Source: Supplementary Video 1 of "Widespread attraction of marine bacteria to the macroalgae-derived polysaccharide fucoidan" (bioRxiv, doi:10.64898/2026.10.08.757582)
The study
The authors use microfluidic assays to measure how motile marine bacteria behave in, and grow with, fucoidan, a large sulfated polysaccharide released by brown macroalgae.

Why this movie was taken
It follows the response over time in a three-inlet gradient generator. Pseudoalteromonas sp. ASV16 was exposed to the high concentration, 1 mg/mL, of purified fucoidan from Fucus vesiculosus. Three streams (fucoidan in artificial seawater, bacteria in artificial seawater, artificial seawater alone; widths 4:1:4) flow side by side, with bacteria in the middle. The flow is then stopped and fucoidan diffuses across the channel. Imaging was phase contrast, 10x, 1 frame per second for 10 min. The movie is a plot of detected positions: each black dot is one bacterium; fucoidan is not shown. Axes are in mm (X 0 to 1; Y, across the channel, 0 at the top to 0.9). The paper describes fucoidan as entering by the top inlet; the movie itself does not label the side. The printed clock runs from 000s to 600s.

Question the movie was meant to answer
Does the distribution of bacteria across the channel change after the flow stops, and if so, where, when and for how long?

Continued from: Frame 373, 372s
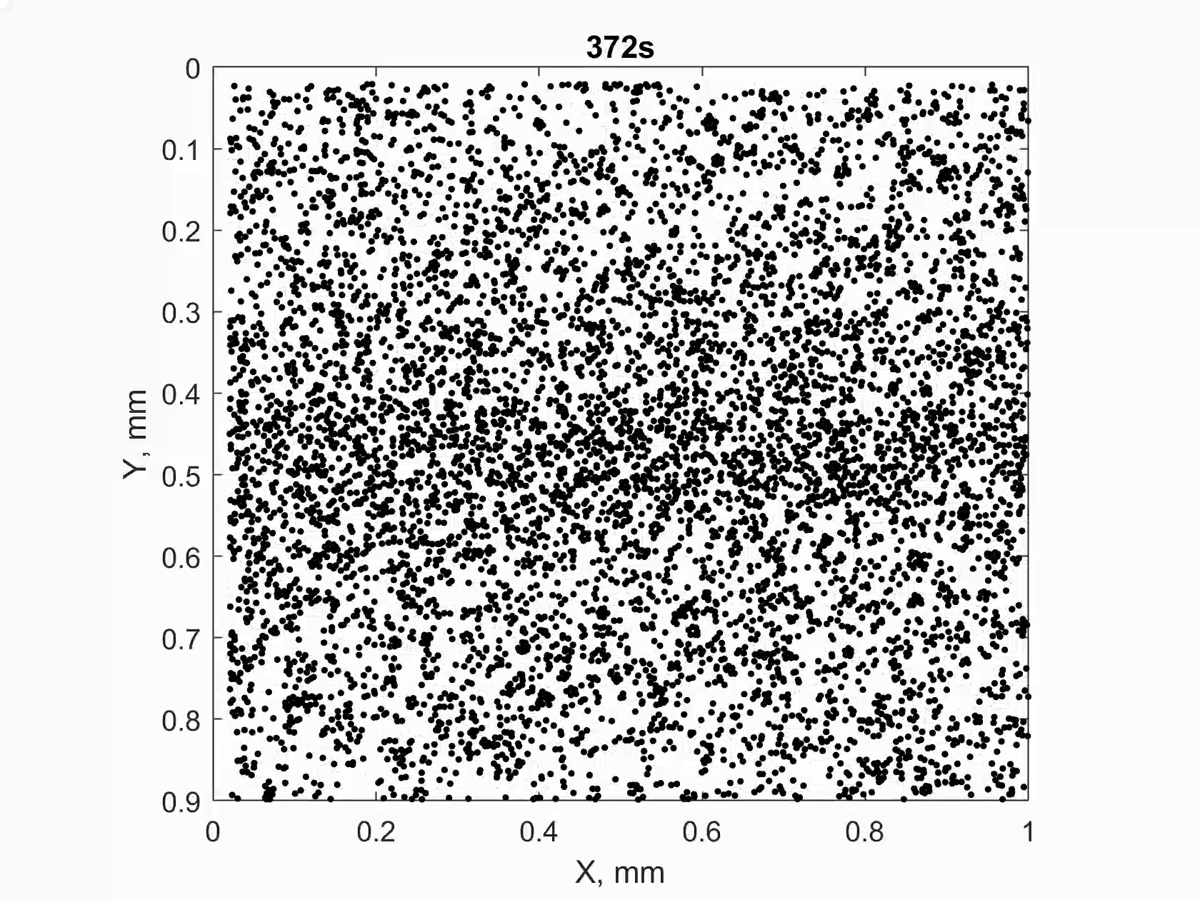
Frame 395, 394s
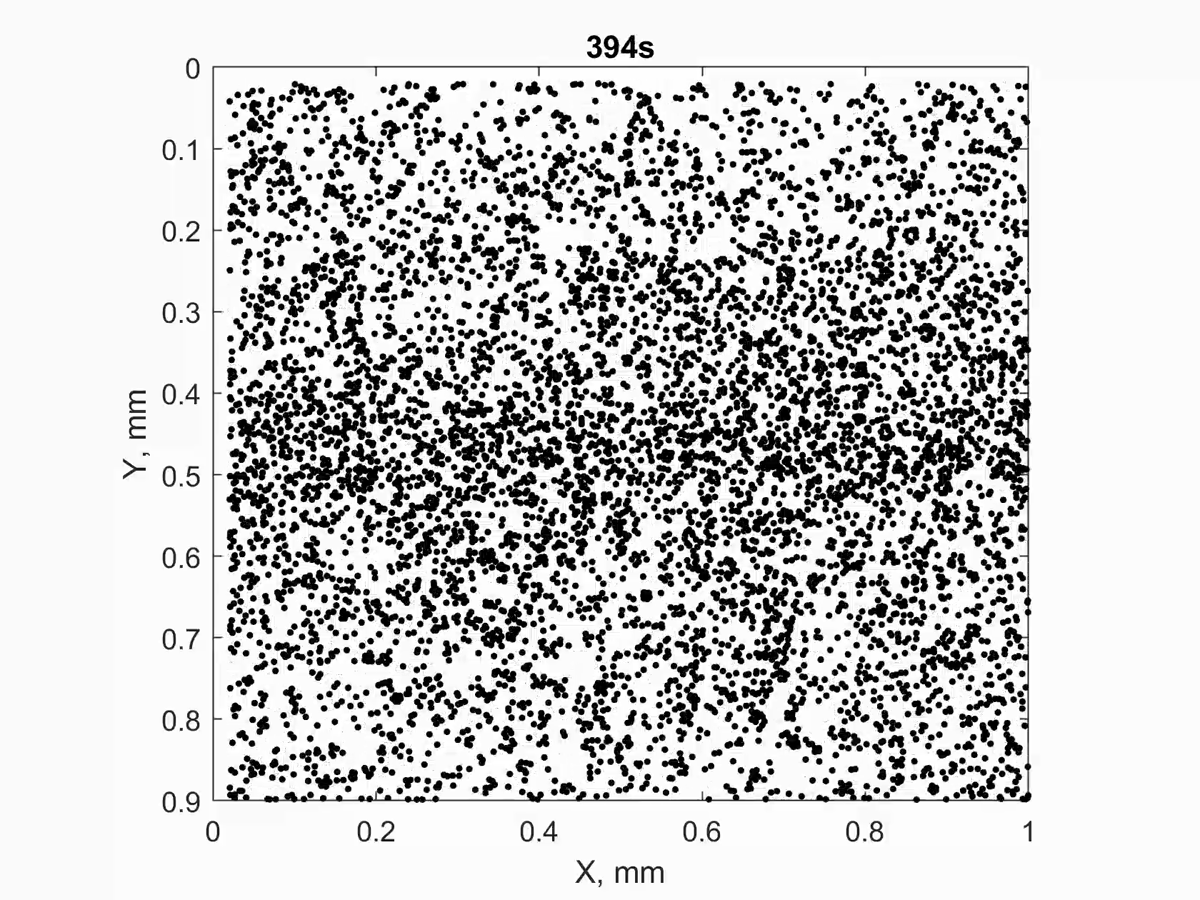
The swimmers keep the same distribution over these 22 seconds, with no sustained drift toward the presumed fucoidan side or away from it. The sparse zone now on the far side, near 0.7 to 0.77 mm, was partly filled moments earlier, and similar gaps on the near side also come and go. They fit chance fluctuations among moving cells rather than local avoidance.

The central excess remains at about 0.4 to 0.53 mm with graded shoulders on both sides, still consistent with a mostly non-swimming core flanked by slower cells.

The balance has now lasted about three minutes with no second wave of attraction. Bacteria that break down fucoidan generally need several enzymes and often hours to do so, so any breakdown here would probably be too slow to renew a cue of small fragments. A pre-existing cue that has spread out, or receptor adaptation, therefore remains the likelier reason the response was brief.

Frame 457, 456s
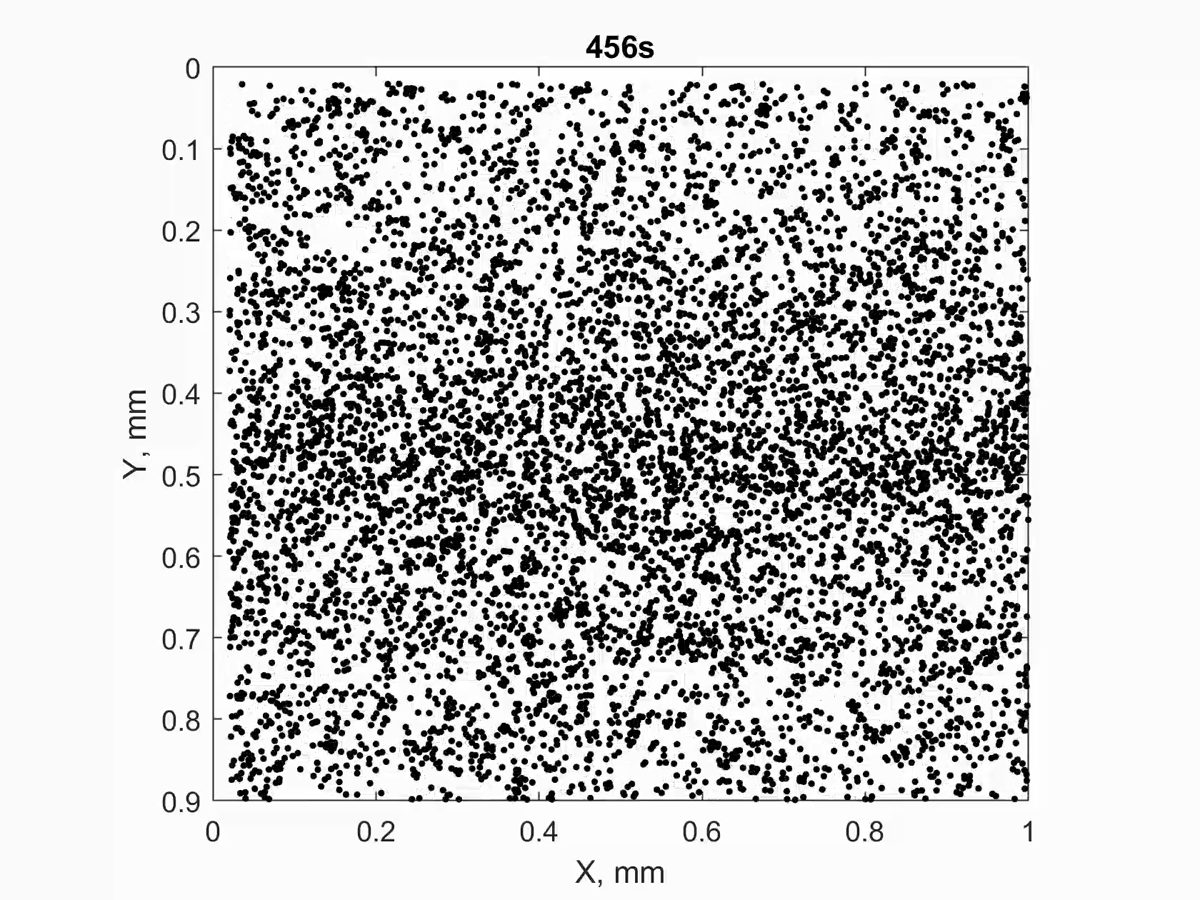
The swimmers remain balanced across both flanks over these 62 seconds, with no sustained drift toward the presumed fucoidan side or away from it. The thin strip now at about 0.73 to 0.78 mm was not a lasting feature of the preceding seconds, and similar gaps elsewhere refill, so chance movement of swimming cells explains it better than avoidance.

The shoulders beside the central excess are gaining cells. Single moments vary, but averaged over several seconds the zones at 0.3 to 0.4 mm and 0.55 to 0.63 mm rise by about 6 to 11% in this interval, the outer flanks change less, and the excess grades out to about 0.56 mm on the far side. The core loses nothing, so this is not simply its cells spreading outward, and Brownian motion would carry non-swimmers only about 20 µm in the whole recording. The number of plotted cells has also risen by about 4%. Cells may be slowing as they cross the middle, or entering the focal plane there; the movie does not say which. Both shoulders gain together, so this is not a return of the early attraction.

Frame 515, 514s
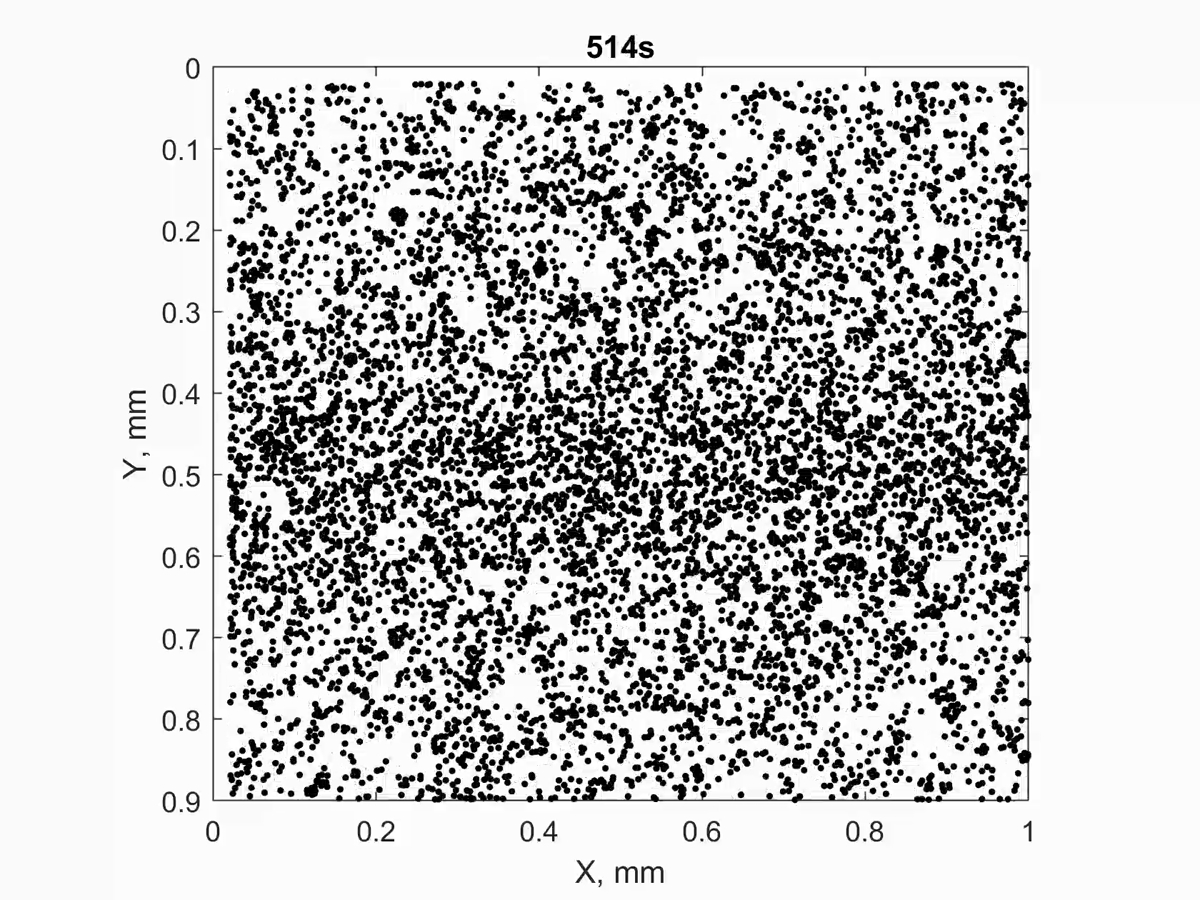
The shoulders around the central excess keep filling over these 58 seconds while the two flanks stay balanced, with no sustained drift toward the presumed fucoidan side or away from it. Sparse patches in the far half, including the strip near 0.75 mm, refill while others open, so exchange between regions continues without renewed attraction.

The excess now spans about 0.4 to 0.57 mm at half height. It looked crisper at about 496 s, but averaged over several seconds its shoulders have been rising since about 300 s while the core has held its density. Undirected swimming should flatten shoulders rather than build them, so cells are probably being added to the middle of the plotted layer, for instance by swimmers slowing down or entering focus. Marine bacteria often reverse direction, which lets a fast cell spread slowly, so frequent reversers could help hold these cells there. Plotted cells rise by another 5% or so.

A few tight knots of cells now appear on both flanks. They could be small aggregates, chance overlaps or repeated detections, and they do not establish clumping.

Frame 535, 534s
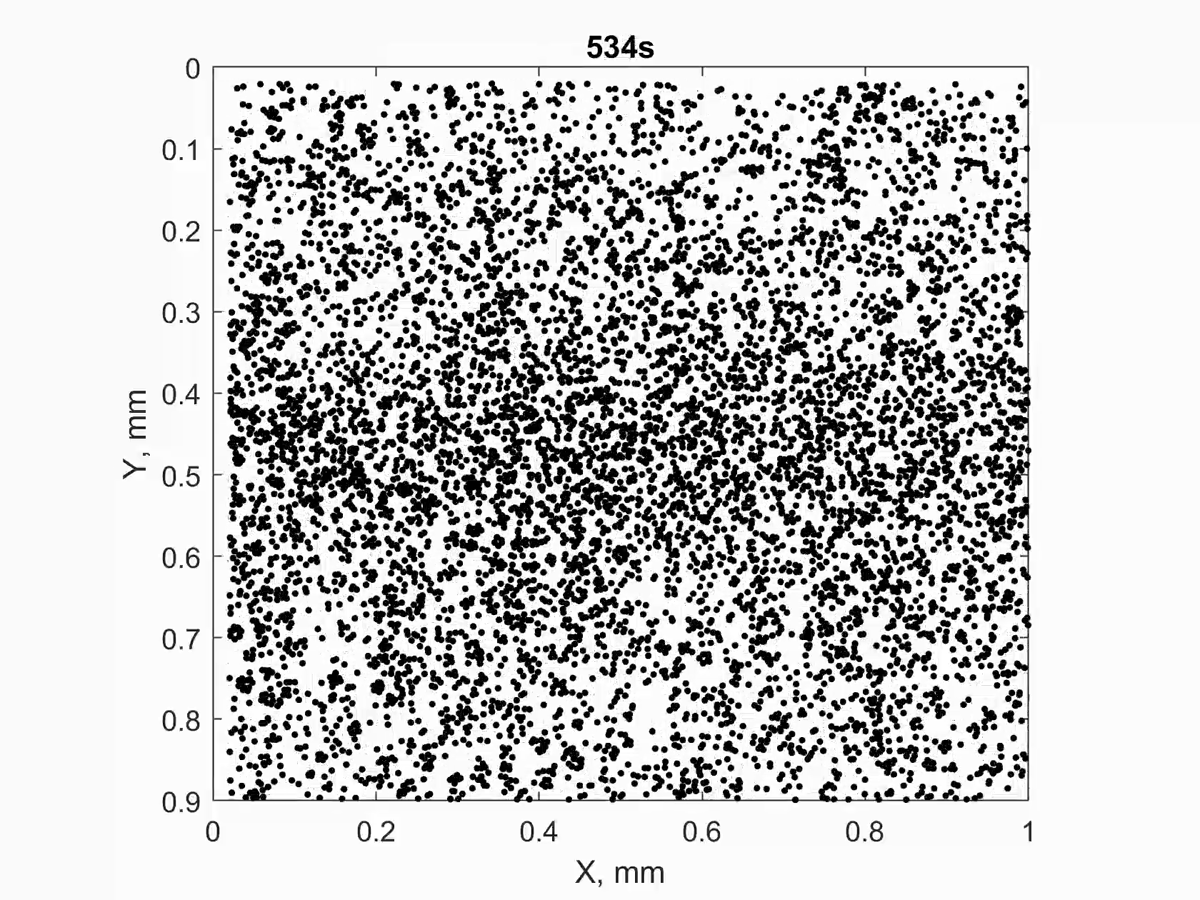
The swimmers keep their balance between the flanks over these 20 seconds, with no sustained drift toward the presumed fucoidan side or away from it. Openings in the far half, such as those now between 0.6 and 0.85 mm, and the thin patches beside the near edge rearrange within seconds, as expected if motile cells are still crossing in both directions.

The tight knots noted earlier do not hold their places: the clearest ones, near 0.18 and 0.70 mm, are gone, and others now appear around 0.69 to 0.76 mm. This argues against growing, surface-attached clumps and favours chance overlaps, repeated detections or small drifting groups.

The central excess grades out to about 0.57 mm on the far side and to about 0.36 to 0.4 mm on the near side, much wider than the 0.1 mm inlet stream. Its shoulders change little over so short a time, and a mostly non-swimming core with slower-spreading cells around it still fits. More than seven minutes after the asymmetry began to relax, the attraction shows no return.

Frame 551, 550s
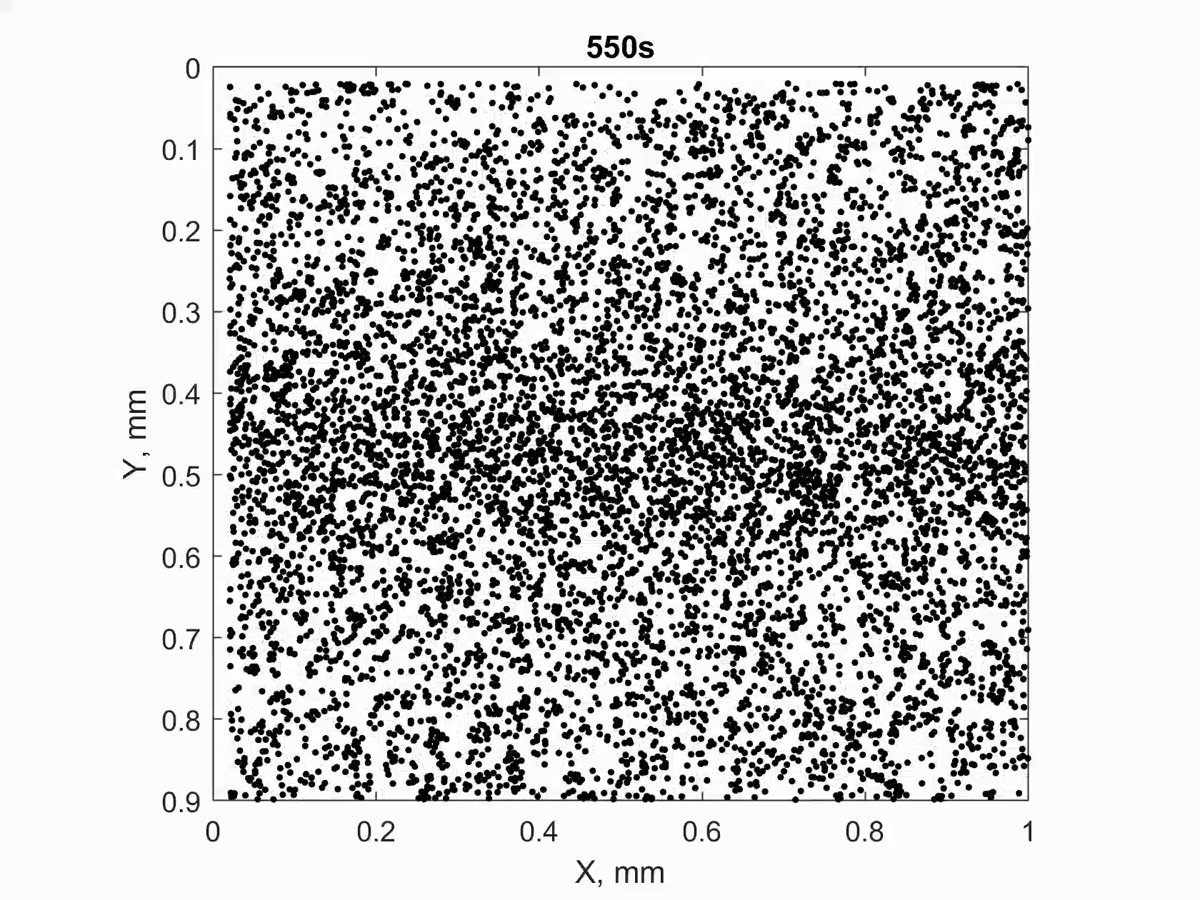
The swimmers keep the two flanks balanced over these 16 seconds, with no sustained drift toward the presumed fucoidan side or away from it. The openings in the far half between 0.6 and 0.85 mm have partly refilled while others come and go, as expected if motile cells are still exchanging places. The knots around 0.69 to 0.76 mm have gone too, which further weakens the case for growing, attached clumps.

The central excess now spans about 0.39 to 0.58 mm at half height. Its far edge lies about 0.05 mm beyond its position at 88 s, and this continues a slow advance rather than a momentary fluctuation. The core has not shifted bodily or thinned, so repulsion or sideways fluid drift would not explain it; the added cells sit on both shoulders. Slow swimmers, or swimmers that have begun to stop near mid-channel, are more likely. The early attraction shows no return, and neither side has a clear layer.

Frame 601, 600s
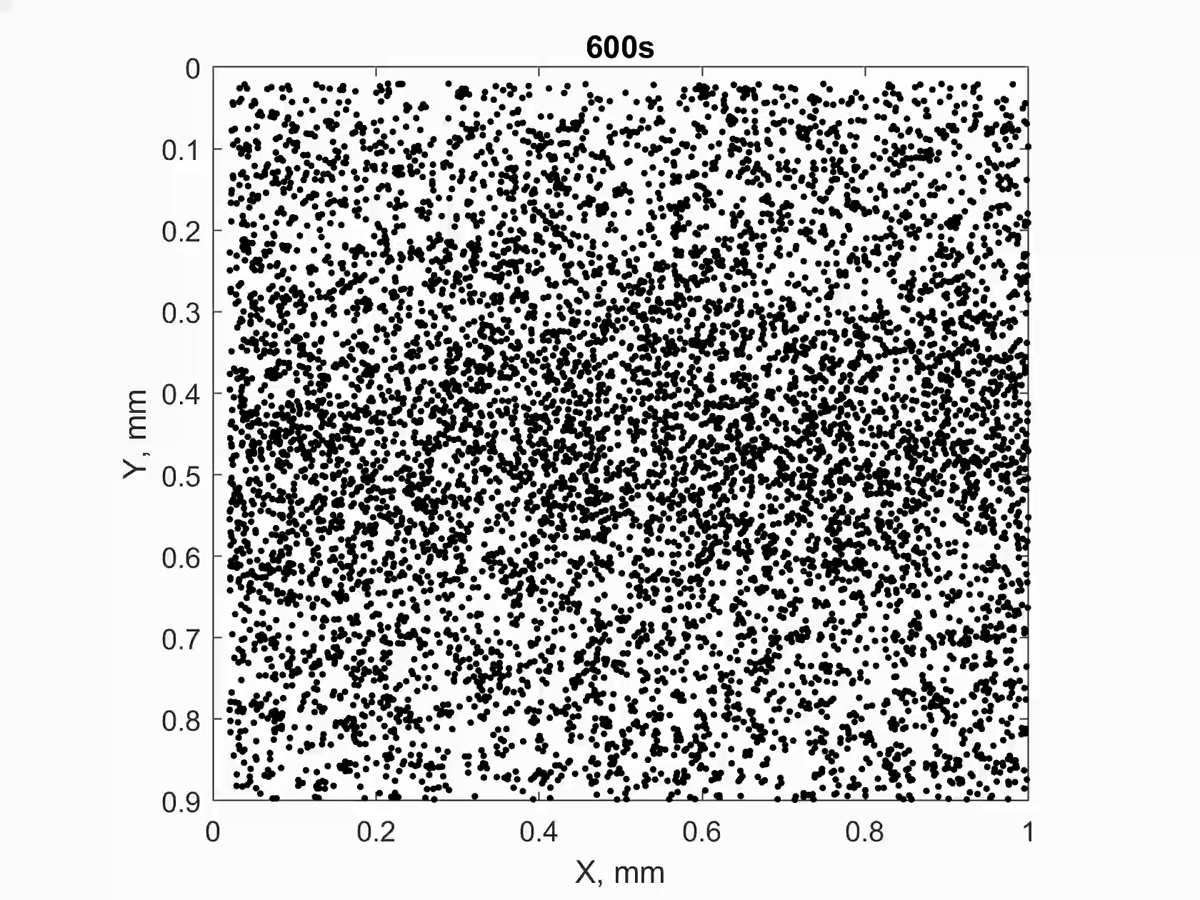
The swimmers end the recording balanced across the channel, with no return of the drift toward the presumed fucoidan side and no layer at either plotted edge. Over these 50 seconds, gaps in both flanks open and refill, so cells probably still exchange between regions without a shared direction.

The central excess is now broad and soft, grading over about 0.35 to 0.58 mm, roughly twice as wide as at 88 s. It looks crisper in some frames, such as at about 576 s, but the widening is gradual and comes from filling shoulders around a core of nearly constant density. Plotted cells are up by nearly a fifth since about 300 s, and cells that hold one spot for 40 s have become about 40% more numerous since about 360 s. Some swimmers have therefore probably stopped or stuck, though cells entering the focal plane could add to the rise. Division is unlikely to explain it, since an increase this fast would need a doubling time of about 20 minutes and should not favour mid-channel.

Overall, the population moved toward the presumed source within seconds, was most biased at about 85 to 90 s, and was nearly balanced by about 210 s. This fits brief chemotaxis to a fading cue or adapting receptors, although the movie alone cannot identify the cue without fucoidan measurements or a no-fucoidan control.

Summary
Pseudoalteromonas sp. ASV16 swims and probably senses changes in a cue over time, prolonging runs in favourable directions. At 0 s the population was already broad, densest at about 0.25 to 0.52 mm across the channel, with the presumed fucoidan side about 30% denser than the other. Within seconds swimmers moved toward that side, most simply by positive chemotaxis; the strip at its edge was fullest at about 33 s, and the far side kept emptying until about 87 s, when the near flank was about 2.8 times as dense. Relaxation then began at once: the ratio was about 2.4 at 108 s, 1.6 at 152 s, 1.1 at 210 s and 1.0 by about 262 s. From there to 600 s no directional drift returned. A central core, probably mostly non-swimming cells from the inlet stream, persisted at about 0.42 to 0.52 mm, while its shoulders filled slowly from about 300 s, roughly doubling the width of the excess between 88 and 600 s. The attraction probably faded because the cue's gradient softened or receptors adapted; the movie shows neither directly.

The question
Yes, the distribution changes, and the movie answers where, when and for how long clearly, but the cause only partly. Cells shift toward the side with the presumed fucoidan inlet within about 12 s (compare 0 and 12 s), are most biased at about 85 to 90 s (88 s shows this well), and relax through 152 and 174 s to near balance by 210 s. The frames at 284, 394 and 600 s show no second directional response and no distinct wall layer, although cells within 0.02 mm of the near edge, or beyond 0.9 mm, are not plotted. A slower, symmetric gain of cells around mid-channel follows from about 300 s. Attribution to fucoidan is uncertain because the source side is unlabelled, fucoidan is invisible and this movie has no fucoidan-free control; the paper's other gradient movies also show one-sided shifts, so none offers a symmetric comparison.

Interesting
1. The attraction starts to fade at about 90 s, probably before an intact polymer could even out across the channel. Cells may follow small fragments or associated molecules, or their receptors may adapt; this strain was drawn most strongly to the largest laminarin fraction (PMC10700628), so a polymer cue is not excluded. Confidence is high in the fading, low in the cause. Test dialysed fucoidan and its small-molecule fraction separately, and image labelled fucoidan.

2. The central core persists while swimmers redistribute around it, suggesting mixed motility within one strain. Close to half of its cells barely move in 2 s, but only about one in six holds one spot for 40 s, so most are free rather than attached. From about 300 s its shoulders fill and cells holding one place become more common, as if some swimmers stop near mid-channel. Confidence is moderate in the mixed motility, low in the stopping. Track single cells, and compare with a flagellum-deficient mutant and a no-fucoidan channel.

3. Plotted cells fall by about a fifth in the first 90 s, stay level until about 300 s and recover most of that loss by 600 s. The early loss comes from the far side without an equal gain on the near side, so some cells may gather in the unplotted strip against the near wall or leave the focal plane. Confidence is high in the trend, which is estimated from how densely dots cover the plot, and low in the cause. Image several depths and include the wall strip.

